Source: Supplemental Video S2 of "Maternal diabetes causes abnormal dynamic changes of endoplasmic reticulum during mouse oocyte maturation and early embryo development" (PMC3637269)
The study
The authors made female ICR mice diabetic with one streptozotocin injection (190 mg/kg; blood glucose above 300 mg/dl) and used live confocal imaging to study the endoplasmic reticulum (ER) in their oocytes and early embryos, with untreated females as controls.

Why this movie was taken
It follows a live oocyte from a diabetic mouse, collected at the germinal vesicle (GV) stage and cultured for in vitro maturation. The text and caption both give S2 as diabetic, though the captions of S2 and S3 are near-identical and the text calls S3 the control. Panels: top left, Hoechst 33342 (blue, chromosomes); top middle, ER Tracker Green (ER); top right, transmitted light; bottom left, merge; the remaining grey area is empty. The printed clock runs from 0 to about 18 h 40 min over 57 frames, about 20 min apart (the paper states 30 min for 10–12 h). No scale is given.

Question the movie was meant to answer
How is the ER distributed in an oocyte from a diabetic mouse during culture, and does its distribution change over time or relative to the chromosomes?

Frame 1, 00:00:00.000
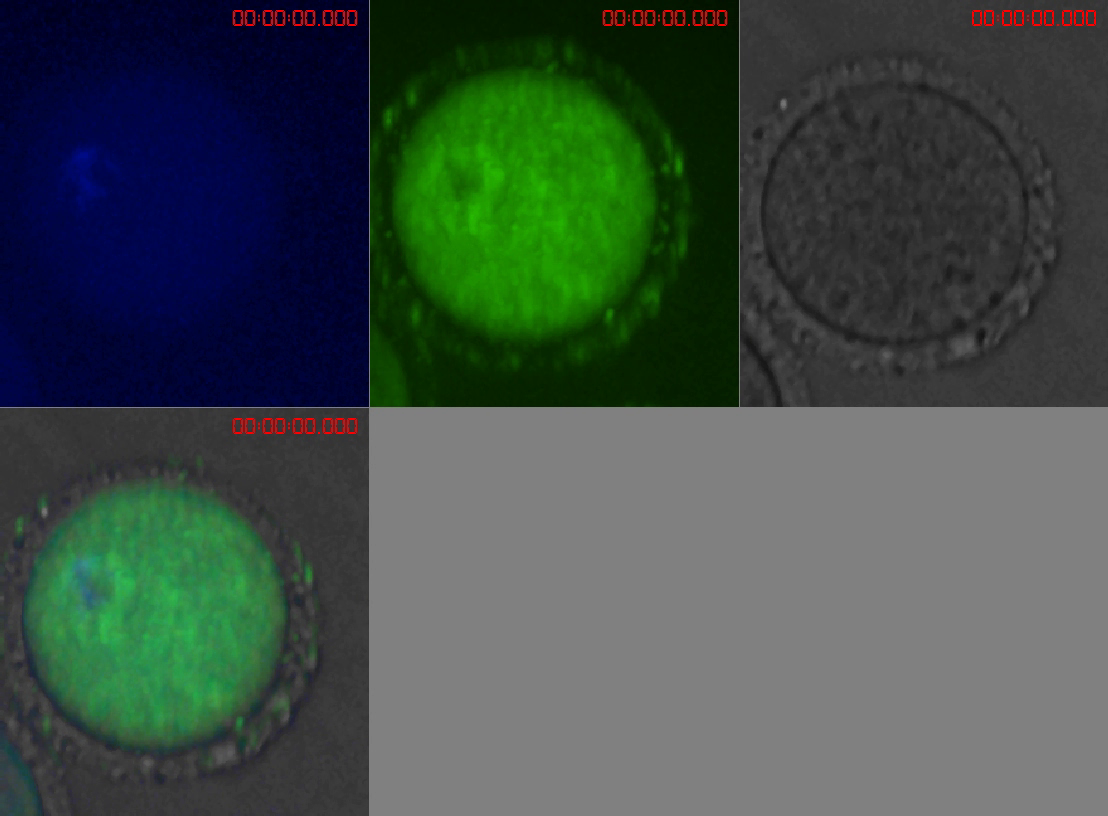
This is a mouse oocyte about to finish, or already leaving, its long prophase I arrest. Its ER stores and releases calcium, makes proteins and lipids, and is moved by microtubules and motors. In healthy mouse oocytes, other work shows ER gathering around the chromosomes and spindle after germinal vesicle breakdown (GVBD), travelling with the spindle to the cortex, and later forming the cortical clusters that support calcium waves at fertilization. The experiment asks whether maternal diabetes disturbs this redistribution.

At time zero, ER Tracker fills the whole cytoplasm fairly evenly, with no cortical clusters. The ER leaves one small gap off-centre, bordered by slightly stronger ER, and the Hoechst-labelled chromatin lies in and beside it as an irregular patch. No clear nuclear outline or nucleolus shows in transmitted light, and the gap is small for a full germinal vesicle. The oocyte is therefore probably at or just past GVBD, with chromosomes condensing, although a section grazing the nucleus could look similar. No polar body is visible, so meiosis I appears unfinished. ER Tracker-positive specks in the surrounding zona are probably remnants of cumulus-cell projections that once fed the oocyte. A single oocyte cannot by itself show a diabetic effect.

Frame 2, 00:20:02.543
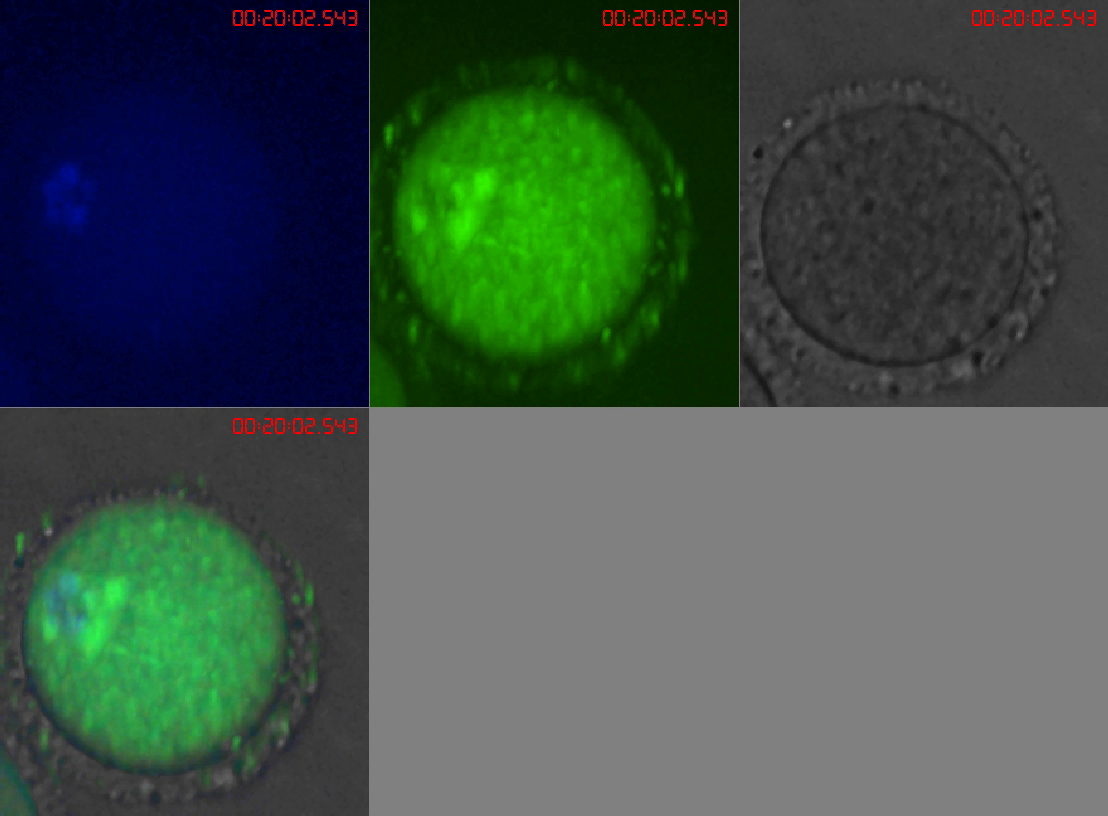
The oocyte is now gathering ER around its condensing chromosomes, which supports the earlier reading that it has just passed GVBD. Within 20 minutes the faint ER border has become dense patches, heaviest on the side facing the cell centre, with a smaller one toward the cortex. The Hoechst signal has tightened from an irregular smear into a ring-like cluster of separate spots, probably condensed bivalents, lying in the ER-poor space between these patches.

In other mouse oocyte studies, dynein draws ER along microtubules growing around the chromosomes after GVBD. That probably happens here, though tubulin is unlabelled. Local ER could then supply calcium and membrane to the assembling spindle.

After allowing for whole-cell drift, the chromosomes lie slightly nearer the closest cortex. Cell rotation or a small focus change could explain this and may sharpen the patches, so it is not yet evidence of spindle migration. The rest of the ER remains spread through the cytoplasm, without distinct cortical clusters.

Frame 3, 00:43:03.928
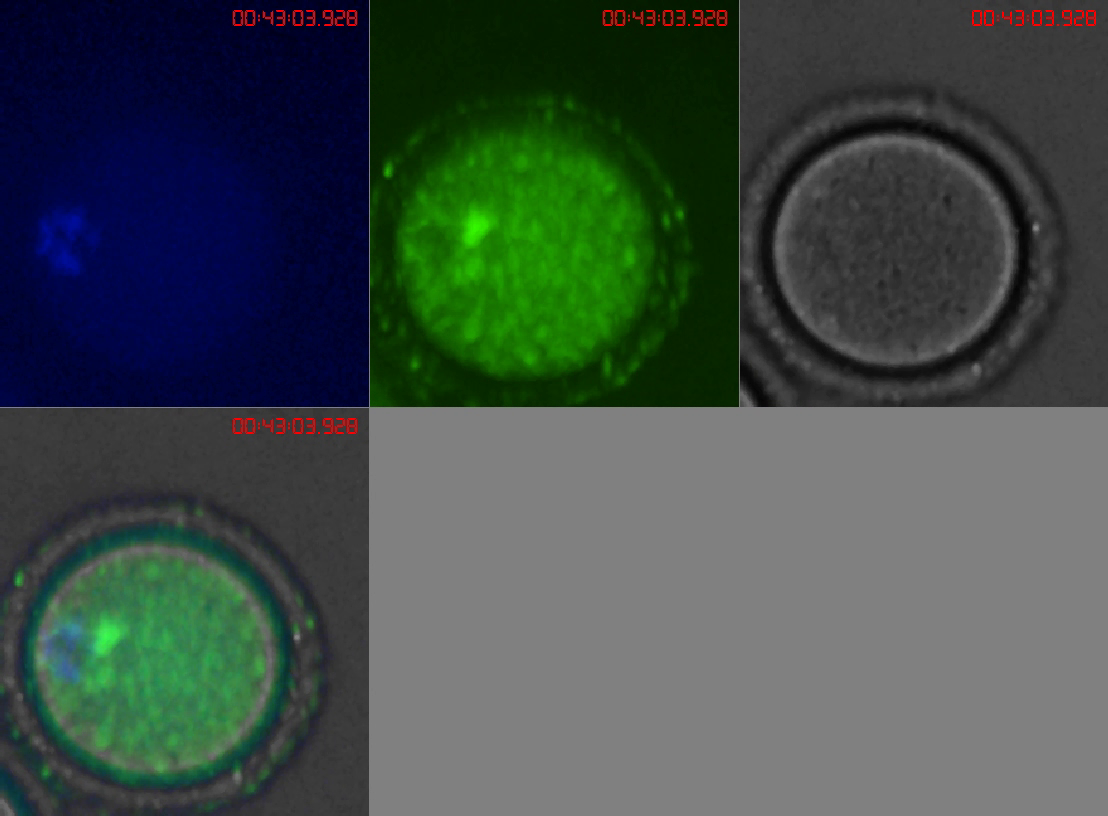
The oocyte keeps its ER unevenly arranged around the chromosomes, and the surrounding ER has become more lopsided. The patch facing the cell centre persists as one compact mass beside the Hoechst-labelled cluster, while its neighbour and the patch toward the cortex have faded. The chromosomes are still separate clumps in an ER-poor pocket, with no aligned plate, consistent with early prometaphase and a spindle that is not yet organised.

The surviving mass could be ER collected by dynein at one dominant microtubule-organising centre, but tubulin is unlabelled. The focal plane has clearly shifted, as the changed cell edge in transmitted light shows, so the other patches may simply lie outside this section. That shift could also explain the dimmer, coarser cytoplasmic ER, which should not be read as ER loss or early cortical clusters.

Chromosomes and ER mass moved mainly with the whole oocyte and zona, so spindle migration is still not evident.

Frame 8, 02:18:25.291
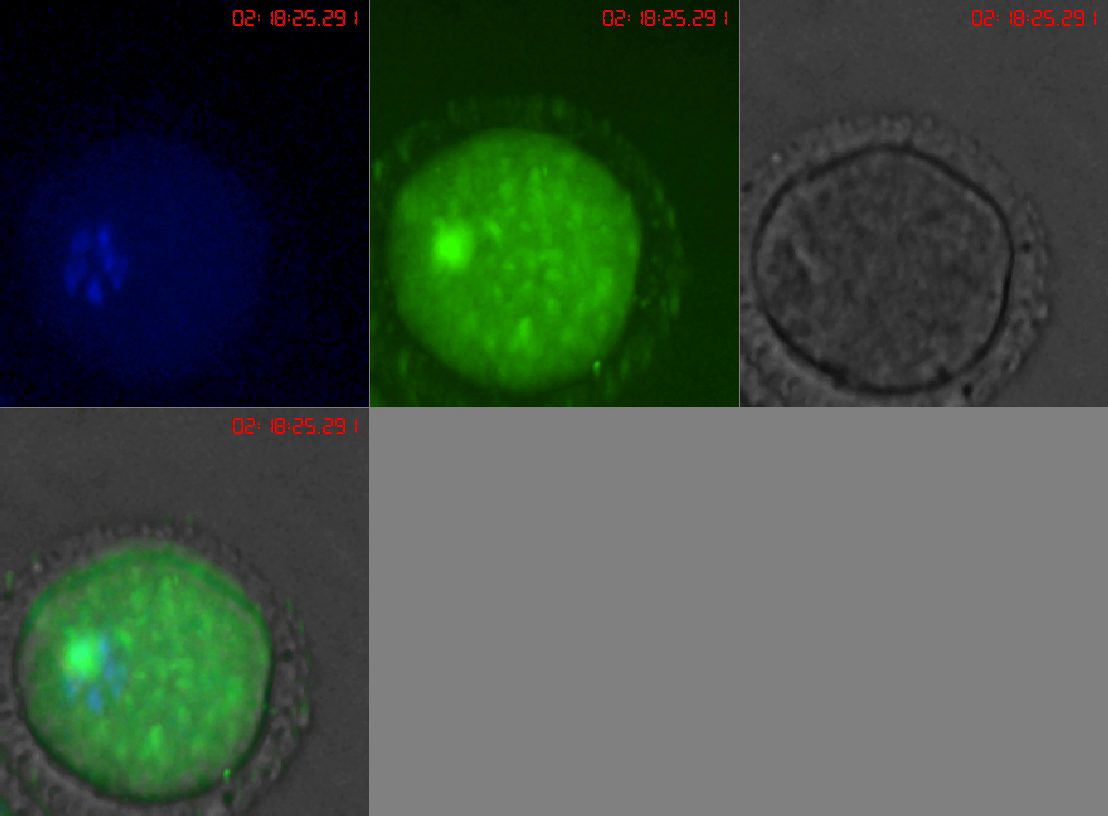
The oocyte has pulled its scattered ER into one body within the chromosome cluster, probably as the first meiotic spindle takes shape. Two, then three ER patches bordered the chromosomes until about 1 h 20 min, which supports the earlier suspicion that the faded ones had only left focus. By about 2 h they had become one elongated mass, now compact and round.

This mass no longer sits on the cell-centre side but overlaps part of the chromosome ring. The Hoechst-labelled bivalents remain separate, with no metaphase plate. In other mouse oocytes, microtubule-organising centres coalesce into a ball with chromosomes around its surface; ER may be following that merger here, though tubulin is unlabelled.

The chromosomes now lie farther from the nearest cortex, the opposite of cortical spindle migration, although rotation or focus could contribute. The cell outline has flattened in places, perhaps from falling cortical tension. Neither cortical ER clusters nor a polar body are visible.

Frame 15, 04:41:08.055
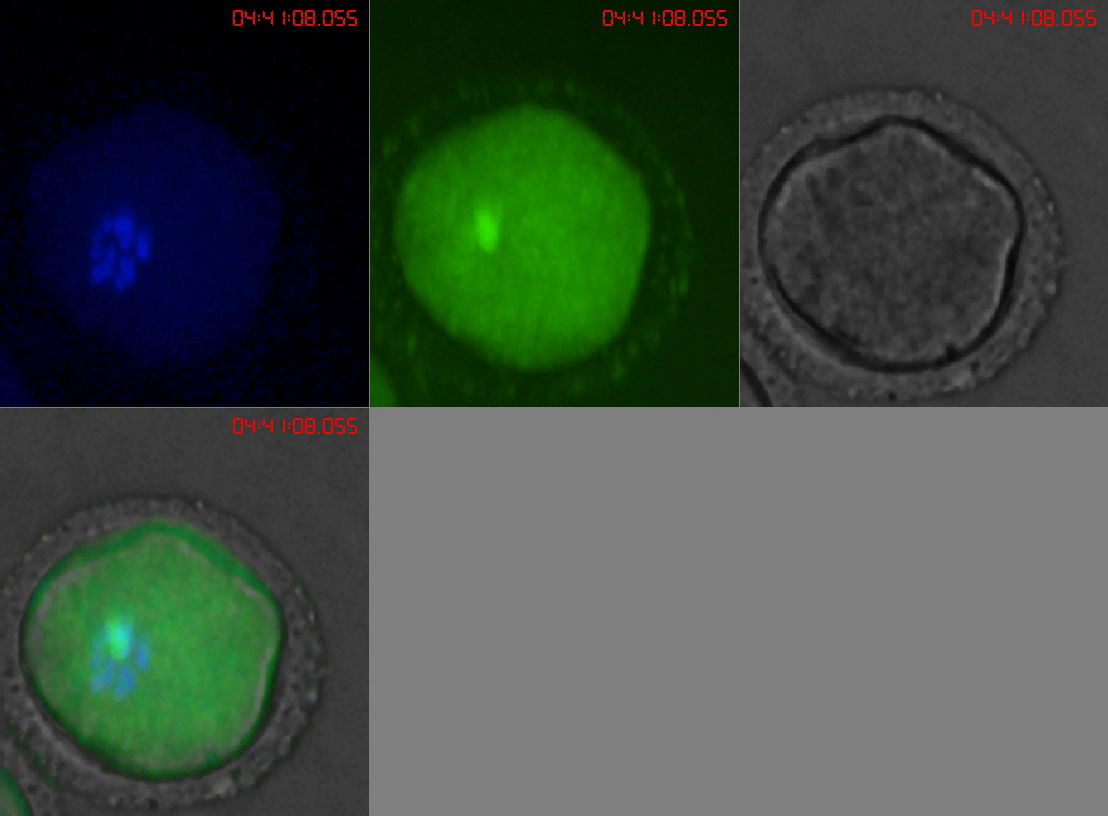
The oocyte is still in prometaphase-like meiosis I, while its ER divides into two more distinct states: a smooth cytoplasmic network and one compact body at the chromosomes. The coarse ER Tracker clumps faded mostly by about 3 h 20 min and stayed gone, probably because the ER dispersed into finer membranes, although transmitted light suggests focus also changed. The chromosome-associated mass persisted but shrank from round to narrow and elongated, which could mean compaction, reshaping along a developing spindle, or partial loss from the section.

Hoechst resolves a rosette of separate bivalents, with ER overlapping one side. The earlier "no metaphase plate" was too firm, because a plate viewed along the spindle axis could look like this.

Chromosomes and ER moved together slightly farther inward, suggesting that they are physically linked, or that the cell rotated. Cortical spindle migration has not begun visibly; no polar body or cortical ER clusters appear, and the cell outline has become more angular.

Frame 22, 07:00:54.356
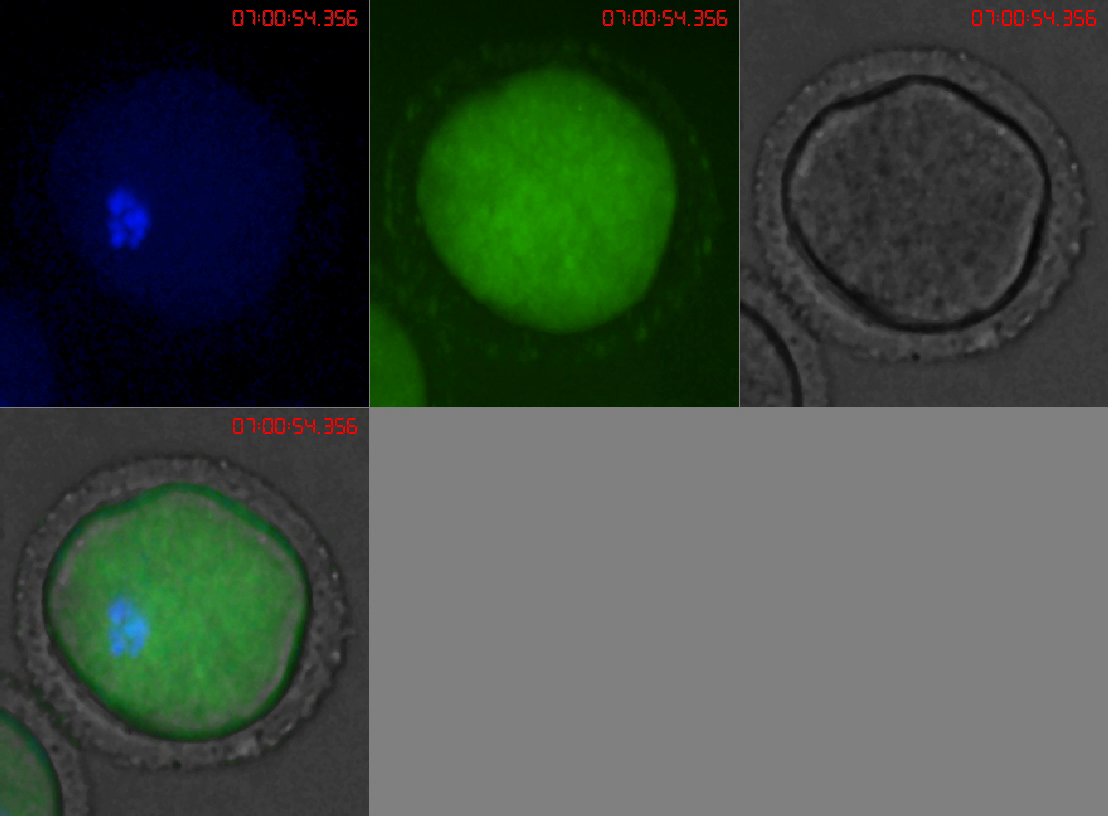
The oocyte is drawing its bivalents together while the ER body beside them drops out of this section. The two first drew apart: by 5 h the ER mass sat at the edge of the Hoechst-labelled cluster instead of overlapping it, mainly because the chromosomes moved away while the ER body almost held its place. This weakens the earlier suggestion of a tight physical link. The ER body then faded steadily, was gone by 6 h, and has not returned.

The chromosomes have meanwhile packed from a wide rosette into a much smaller, still lumpy group. This is consistent with congression as microtubules and motors build a bipolar spindle (unlabelled here), although bivalents clumping without a working spindle could look similar. The ER body may have dispersed into the network, or moved to a spindle pole outside the section as the spindle turned; one plane cannot tell these apart.

Allowing for drift, the chromosomes now lie modestly nearer the closest cortex. About half of that shift came between 4 h 40 min and 5 h, with smaller steps later. This could be early, actin-driven spindle migration. Rotation of the whole cell fits the first step less well, because the ER body did not turn with the chromosomes, but spindle turning or a focus change still fits. The remaining ER is fairly even and reaches right up to the chromosomes, without an ER-poor spindle zone, perichromosomal ring or cortical clusters, and no polar body is visible.

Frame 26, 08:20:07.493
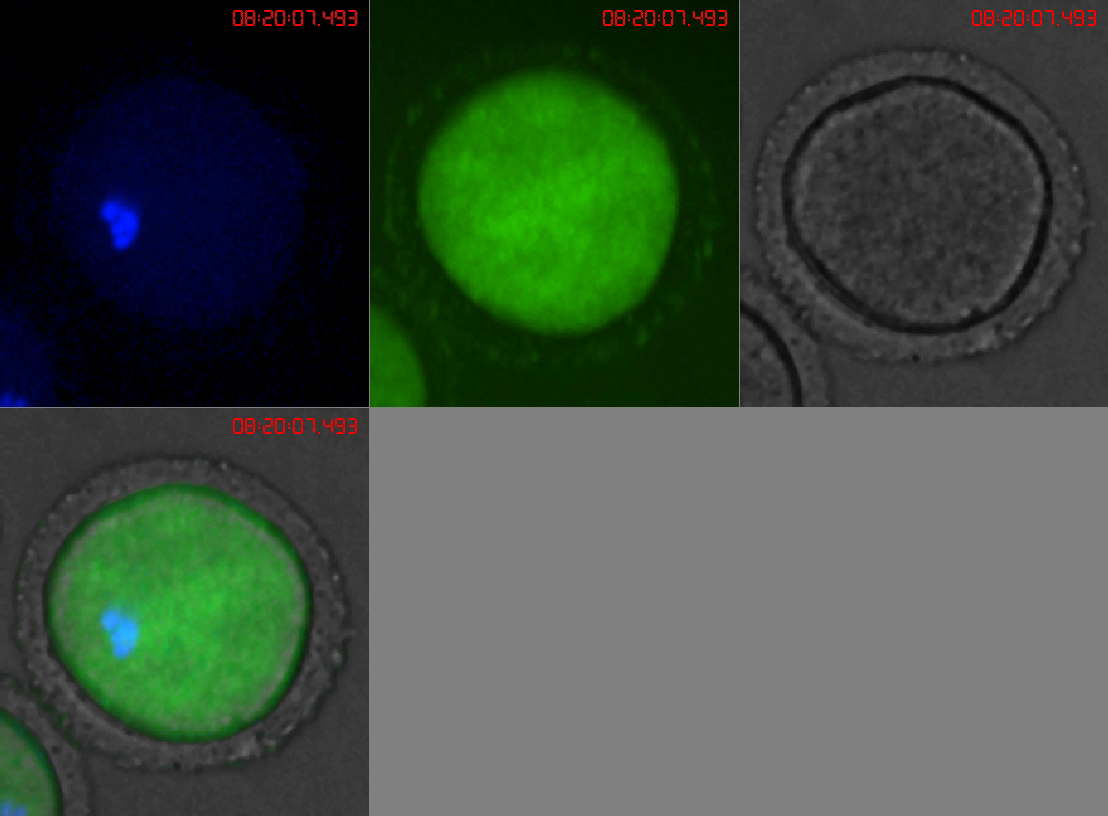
The oocyte is packing its bivalents into one tight group, but nothing in the ER yet shows a spindle around them. The Hoechst-labelled spots of the rosette begin to merge by 7 h 20 min and form a compact, notched mass by 7 h 40 min. Congression on a meiosis I spindle is one reading. However, no straight metaphase plate appears, and ER fills the cytoplasm right up to the chromosomes. In another oocyte recorded on the same clock (Video S3), a bar-like plate lies in an ER-poor spindle zone bordered by ER at this time. The spindle here may therefore be small, turned out of the section, or failing, with the bivalents clumping instead of aligning.

The chromosomes also move slightly closer to the nearest cortex, mostly between 7 h 40 min and 8 h, then hold there. This small step adds only weak support for spindle migration, and rotation is not excluded.

The ER does not re-form a body or ring at the chromosomes, but it gathers into broad, ill-defined bands by 8 h 20 min, probably through network rearrangement. Its overall signal also strengthens, as it does in the neighbour and in the S3 oocyte, so dye uptake or detection probably explains that rise. The cell outline becomes rounder, perhaps as cortical tension is redistributed; the S3 oocyte rounds up over the same hours, so this is not peculiar to this cell. No cortical ER clusters, chromosome separation or polar body are visible.

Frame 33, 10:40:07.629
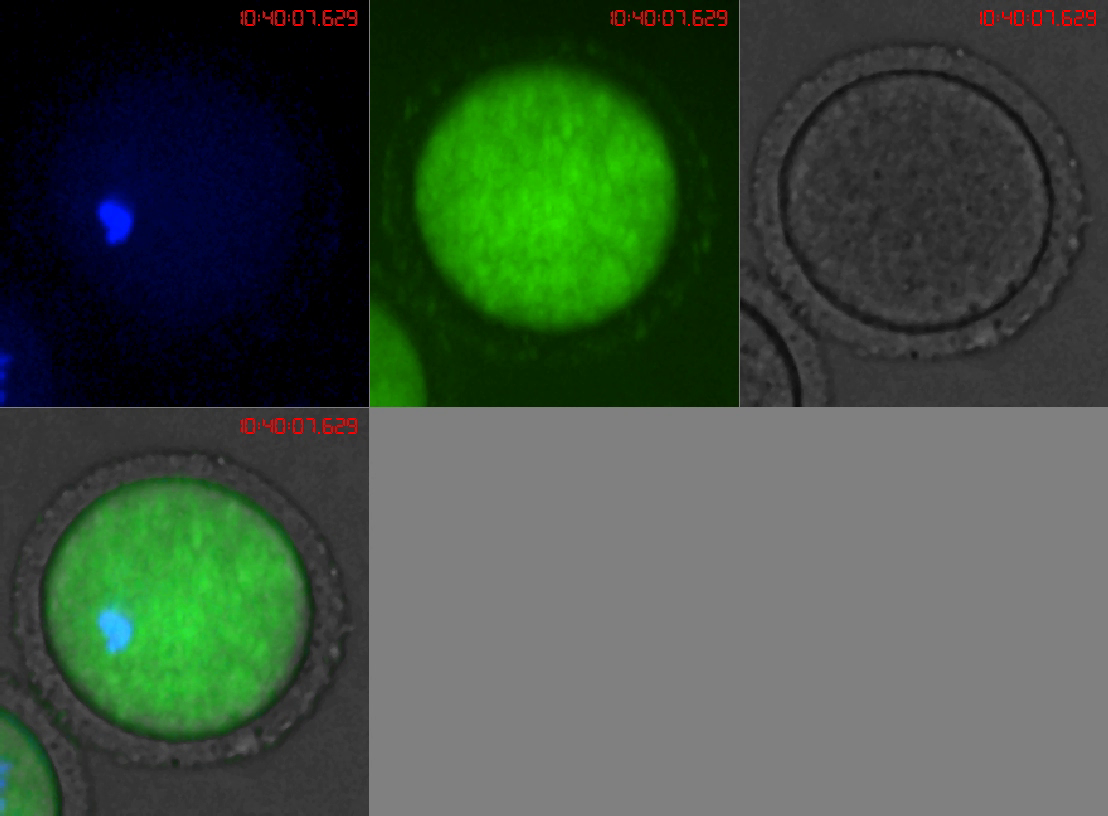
The oocyte keeps its bivalents in one compact group without starting anaphase, while its cytoplasm stops mixing. Until about 9 h 20 min the ER pattern away from the chromosomes was largely reshuffled between frames. From about 9 h 40 min the same patches persist, and by 10 h 40 min the pattern is almost frozen (frame-to-frame correlation rising from about 0.3 to about 0.8). Cytoplasmic flow and ER movement need ATP, actin and motors, so this probably marks a loss of cell activity rather than a quiet metaphase.

The Hoechst-labelled mass slowly loses its notches and becomes a two-lobed clump. Bivalents brought together on a spindle could look like this, but so could chromosomes clumping without one, and the surrounding ER still leaves no spindle-shaped clearing. The chromosomes keep nearly the same distance from the closest cortex, so the earlier small steps have not become sustained spindle migration.

In other mouse oocytes, anaphase I came about 7–9 h after GVBD in one study (PMC6168559). If GVBD was near time zero, this oocyte is late. The S3 oocyte, on the same clock, had separated its chromosomes by 10 h 20 min. Checkpoint delay, failing energy supply, or stress from diabetes, dye or light could hold this one back.

The ER loses its broad bands and becomes a finer, grainy network without a chromosome-associated ring or cortical clusters. Its signal rises mainly after 10 h, but the neighbour and the S3 oocyte brighten too, so dye uptake or detection is the likelier cause. The cell becomes almost circular by about 9 h 20 min. No polar body is visible.

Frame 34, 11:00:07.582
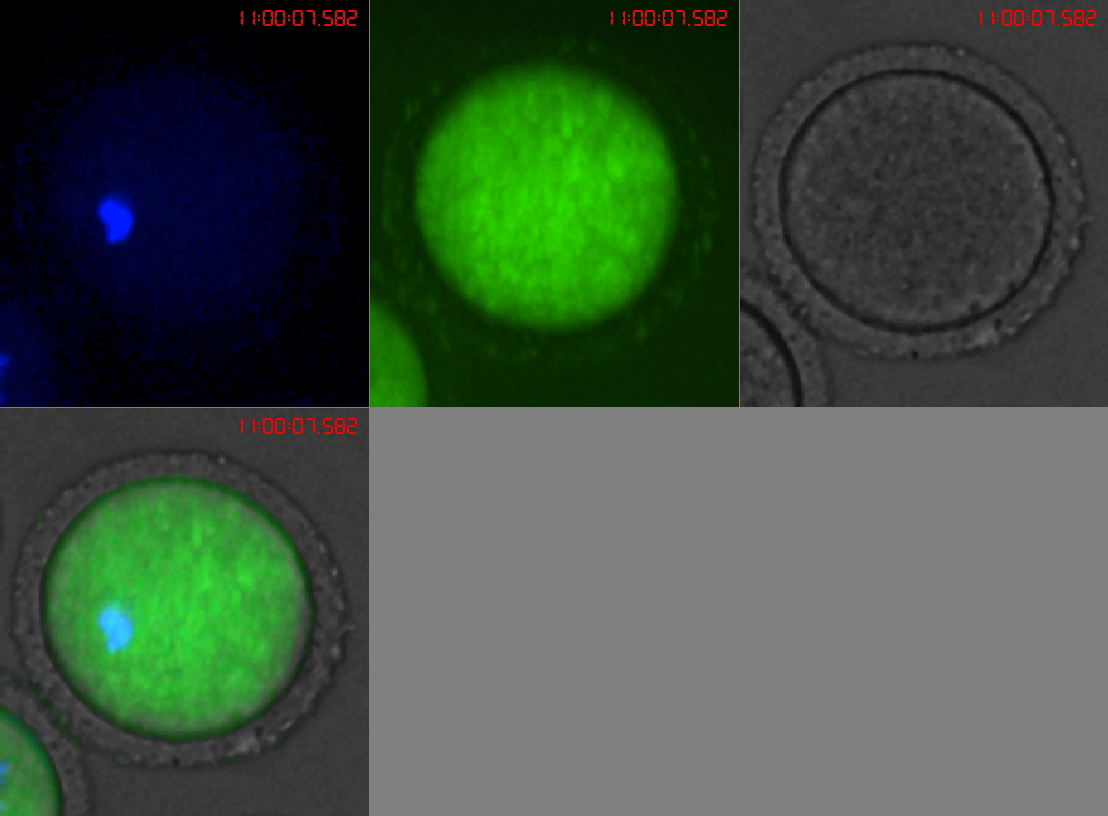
The oocyte is still arrested in meiosis I, with no visible step toward anaphase and an almost motionless interior. The Hoechst-labelled bivalents remain one compact, two-lobed group at essentially the same distance from the closest cortex. A stable spindle could hold them there, but so could a cytoplasm that no longer moves; movement out of the section would be missed. No polar body or bulge appears, and the cell stays round. A checkpoint still holding, slow timing, or a cell losing activity would all fit.

The ER also keeps its arrangement: a grainy network, strongest in the interior, with no ring or spindle-shaped clearing at the chromosomes and no cortical clusters. Nearly every coarser ER-rich patch stays where it was 20 minutes earlier, far more than earlier in the movie. There is thus little net cytoplasmic flow at this scale, although finer membrane exchange would not be resolved. The ER now ends slightly short of the cell edge seen in transmitted light, leaving a thin rim that has widened slowly since about 9 h. The ER may be withdrawing from the cortex, but focus could contribute. The earlier rise in ER Tracker signal has not clearly continued.

